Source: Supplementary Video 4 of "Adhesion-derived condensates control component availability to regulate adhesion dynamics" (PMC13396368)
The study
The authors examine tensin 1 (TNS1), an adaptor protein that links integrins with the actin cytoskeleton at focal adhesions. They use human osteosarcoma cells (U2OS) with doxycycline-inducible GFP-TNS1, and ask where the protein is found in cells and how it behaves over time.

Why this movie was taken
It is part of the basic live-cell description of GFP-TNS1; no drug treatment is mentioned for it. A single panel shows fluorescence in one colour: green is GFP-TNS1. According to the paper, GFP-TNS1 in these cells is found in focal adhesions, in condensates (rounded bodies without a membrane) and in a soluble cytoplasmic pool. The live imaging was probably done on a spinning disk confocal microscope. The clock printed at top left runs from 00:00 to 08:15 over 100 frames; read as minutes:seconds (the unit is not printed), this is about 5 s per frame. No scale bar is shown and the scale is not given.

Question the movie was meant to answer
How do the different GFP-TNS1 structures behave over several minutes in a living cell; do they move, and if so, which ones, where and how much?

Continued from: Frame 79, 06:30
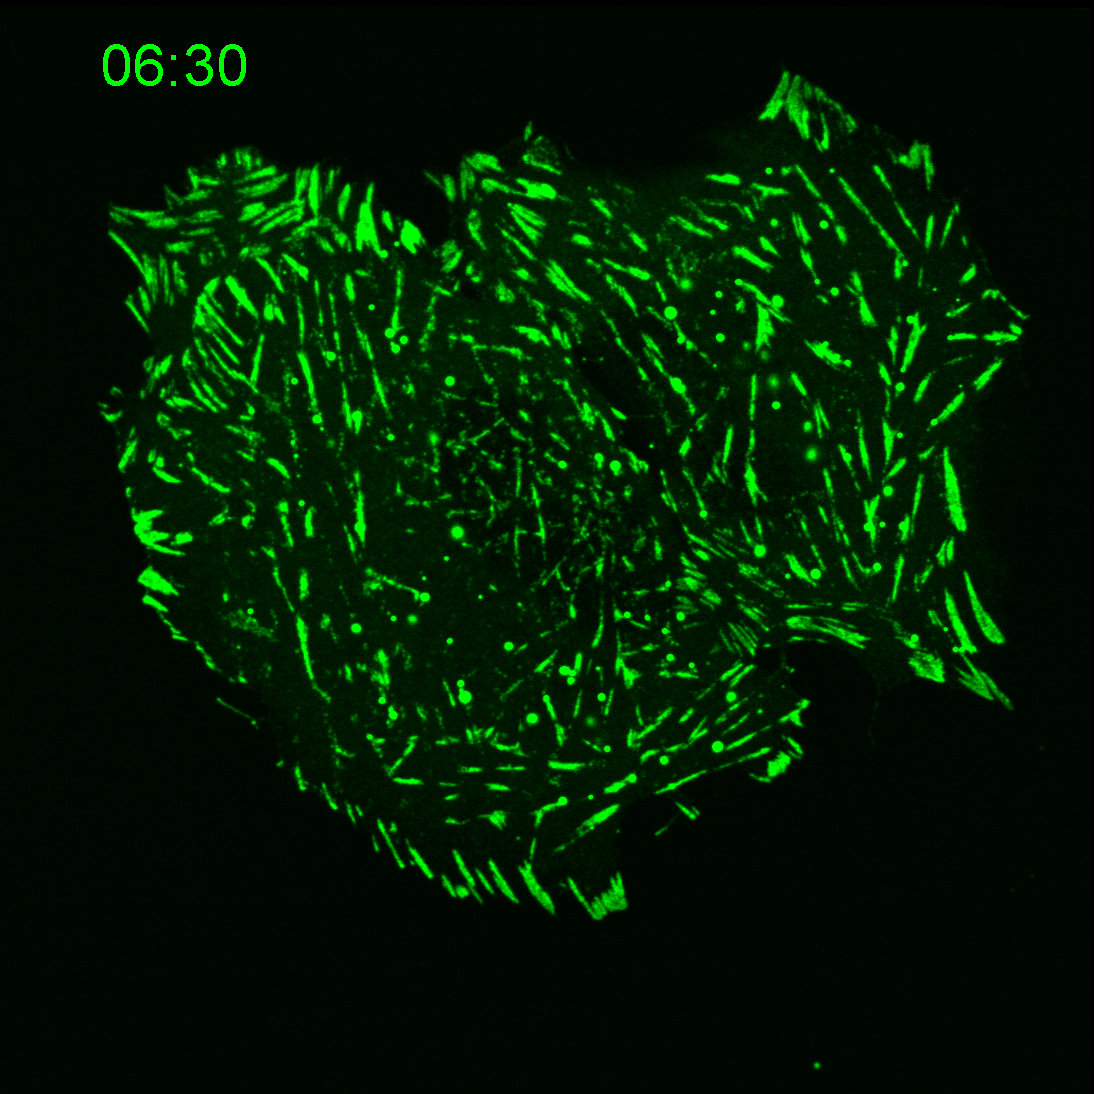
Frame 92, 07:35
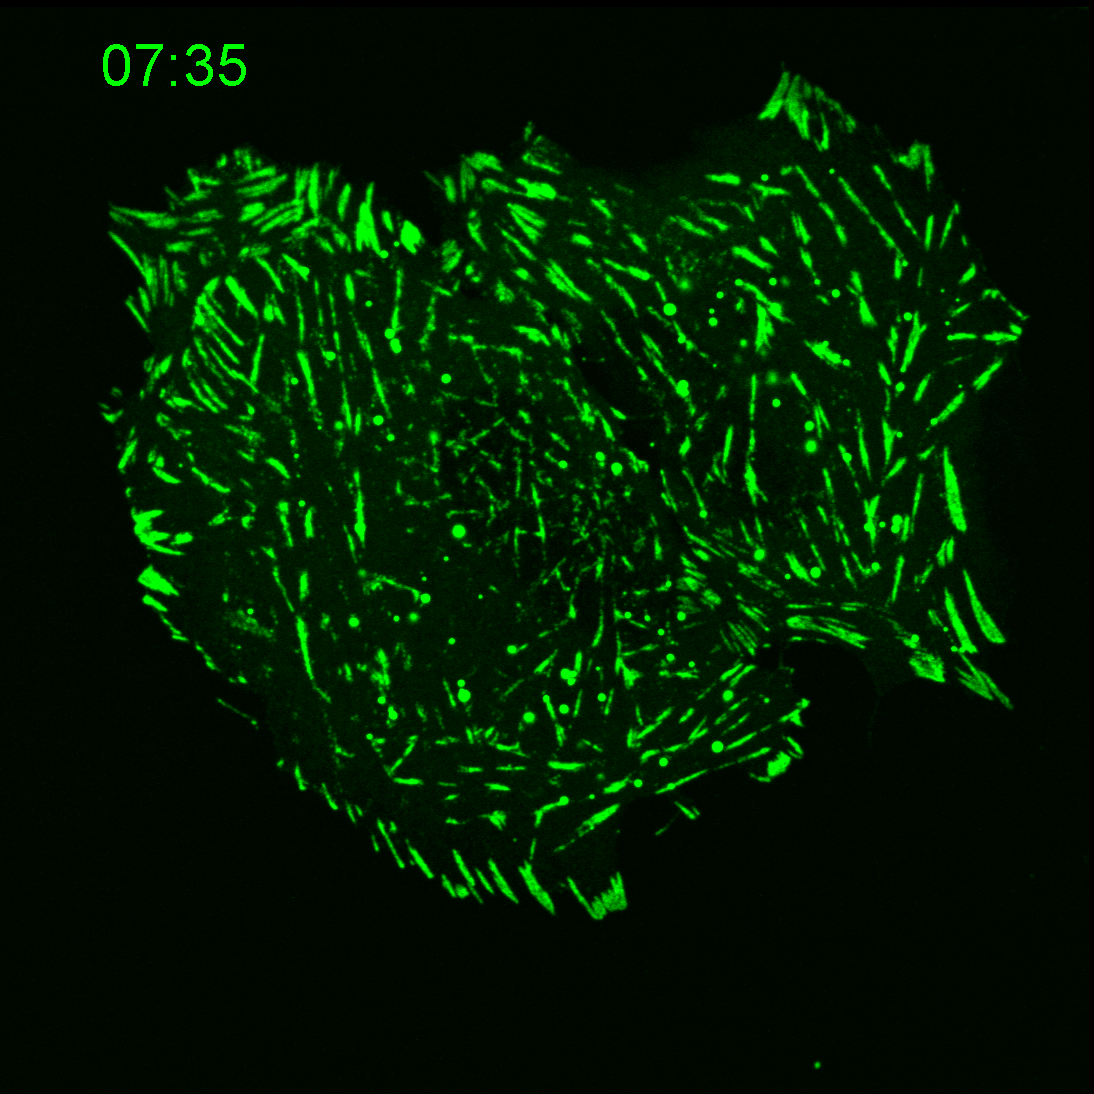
GFP-TNS1 condensates switch between running and resting independently. The large condensate left of the central meshwork, which jumped just before 06:30, now stays almost where it landed, and the probable earlier traveller beside the cleft is also still. Each push was therefore brief and local rather than a persistent drive.

A condensate among the right-hand adhesions, probably the one that ran the other way along this lane after 02:10, is the clear mover now. It holds position until about 07:10, then shifts roughly three diameters along the adhesion axis, nearly two of them within 5 s, and ends touching another body. Two outlines are still discernible, so docking is better supported than fusion at this moment. In the upper right territory, another condensate closes on a neighbour by one to two diameters, also without clear merging. The meshwork-edge pair remains separate. A resistant surface or intervening cytoskeleton could delay coalescence.

Two blurred bodies in the right territory sharpen, probably by moving into the focal plane. Focal adhesions and central streaks show no resolvable sliding or turnover in this interval, and the retraction at the fan-shaped corner lobe has almost stopped, so integrin-linked TNS1 structures remain the stationary population.

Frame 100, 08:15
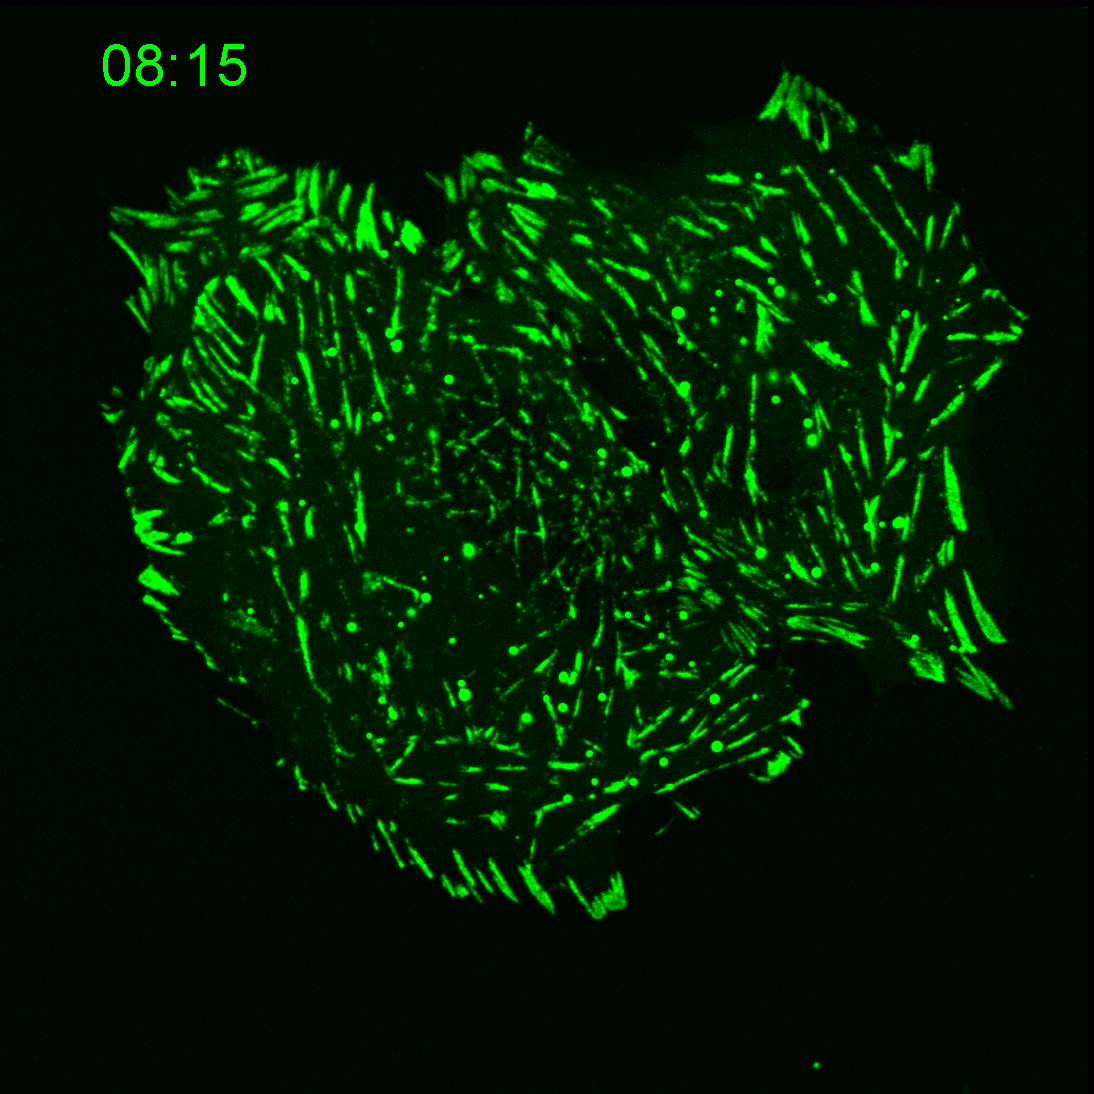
GFP-TNS1 condensates keep moving in short, separate steps as the movie ends, and most adhesions stay anchored. The large condensate left of the central meshwork leaves its resting place after about 07:40. It advances roughly one and a half diameters in two steps, with a pause around 07:50–08:00, continuing downward and slightly toward the cell centre. This resumes its jump before 06:30, so the local push probably recurs, although release from successive cytoskeletal cages would look similar.

The docked right-hand pair loses its waist between 07:45 and 07:50 and stays one compact body to the end. By 08:15 its projected area is close to that of one sphere with the pooled volume, so fusion is likely, though an adjoining adhesion blurs its outline. At the meshwork's right edge, by contrast, one condensate moves away from its partner by up to a diameter, so long proximity did not commit them to fusion. A few bodies in the lower and upper right territories appear or sharpen, probably entering the focal plane.

Across eight minutes, then, TNS1 forms two dynamically distinct assemblies: matrix-linked adhesions that nearly all keep their place, apart from a few shifting inward at one retracting corner lobe, and condensates that alternate between confinement and brief displacement and sometimes merge. What drives those displacements remains untested here.

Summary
Over about eight minutes, GFP-TNS1 forms an anchored network and a mobile set of condensates within the same spread cell territory. Nearly all focal adhesions and central streaks, probably fibrillar adhesions, keep their positions, as expected for TNS1 linked through integrins to fixed matrix. The exception is one fan-shaped corner lobe, where the margin slowly draws in and a few rim adhesions shift inward. The imaging cannot show molecular exchange within adhesions.

Condensates alternate between confinement and runs. A large one beside the cleft moves about three diameters in the first minute. Probably the same body passes outward after 02:20, then runs about six diameters between 03:15 and 03:40. One among the right-hand adhesions runs about five diameters between 02:10 and 02:40. Another, left of the central meshwork, jumps about four and a half diameters between 06:10 and 06:30 and steps onward after 07:40.

Many others shift by a diameter or less. Neighbours do not share these paths, so local forces such as actomyosin or organelle traffic are more likely than bulk flow, though none is labelled. Some condensates meet and part again, but two pairs probably fuse, one near 04:30 and one near 07:50. The faint soluble pool shows no interpretable change.

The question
The movie answers this partly: clearly for which structures move, incompletely for how far and why. Condensates move, individually and intermittently, while adhesions mostly stay put. From 00:00 to 04:20 to 08:15, the left-hand large condensate leaves its starting place and ends about eight diameters away, nearer the cell centre. The cleft traveller occupies different places at 00:00, 02:10, 04:20 and 06:30, whereas surrounding adhesions remain recognisable throughout. Distances can be given only in condensate diameters because there is no scale. Vertical movement is inferred from focus changes, and whole-structure imaging cannot measure exchange with the soluble pool.

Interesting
1. Large condensates make some of the longest runs while nearby smaller ones barely move. Three followed closely typically shift less than a fifth of a diameter in 5 s, yet single steps reach two to three diameters. This could mean that active forces or sudden release from a cage act on them, rather than free thermal diffusion alone. Confidence is moderate, as few were followed. Tracking against diameter, with actin or microtubules labelled and myosin II or microtubules inhibited, would test this.

2. Contact has different outcomes. The pair below the meshwork becomes one body at 04:30, with the area expected for pooled volume, and is nearly round by 05:55; the right-hand pair loses its waist by 07:50. Another movie of these cells shows two condensates merge and round up over about four minutes, so slow rounding after fusion is expected. Yet the meshwork-edge pair stays apart through 08:15, perhaps separated by cytoskeleton or never truly touching. Confidence is moderate for fusion and low for what prevents it. Fast three-dimensional imaging, with photobleaching of part of a condensate, would help.

3. At the fan-shaped corner lobe, the margin between adhesions recedes by one to two condensate diameters, mostly in the first half of the movie. A small rim adhesion there slides inward by about one diameter, mainly between 03:15 and 06:30. A speck outside the cell stays put and total cell area changes by less than one percent, arguing against drift or general shrinkage. This is probably local lamella retraction with adhesion sliding or turnover. Confidence is moderate for the retraction and low for its cause; longer imaging with paxillin and a membrane marker would test it.

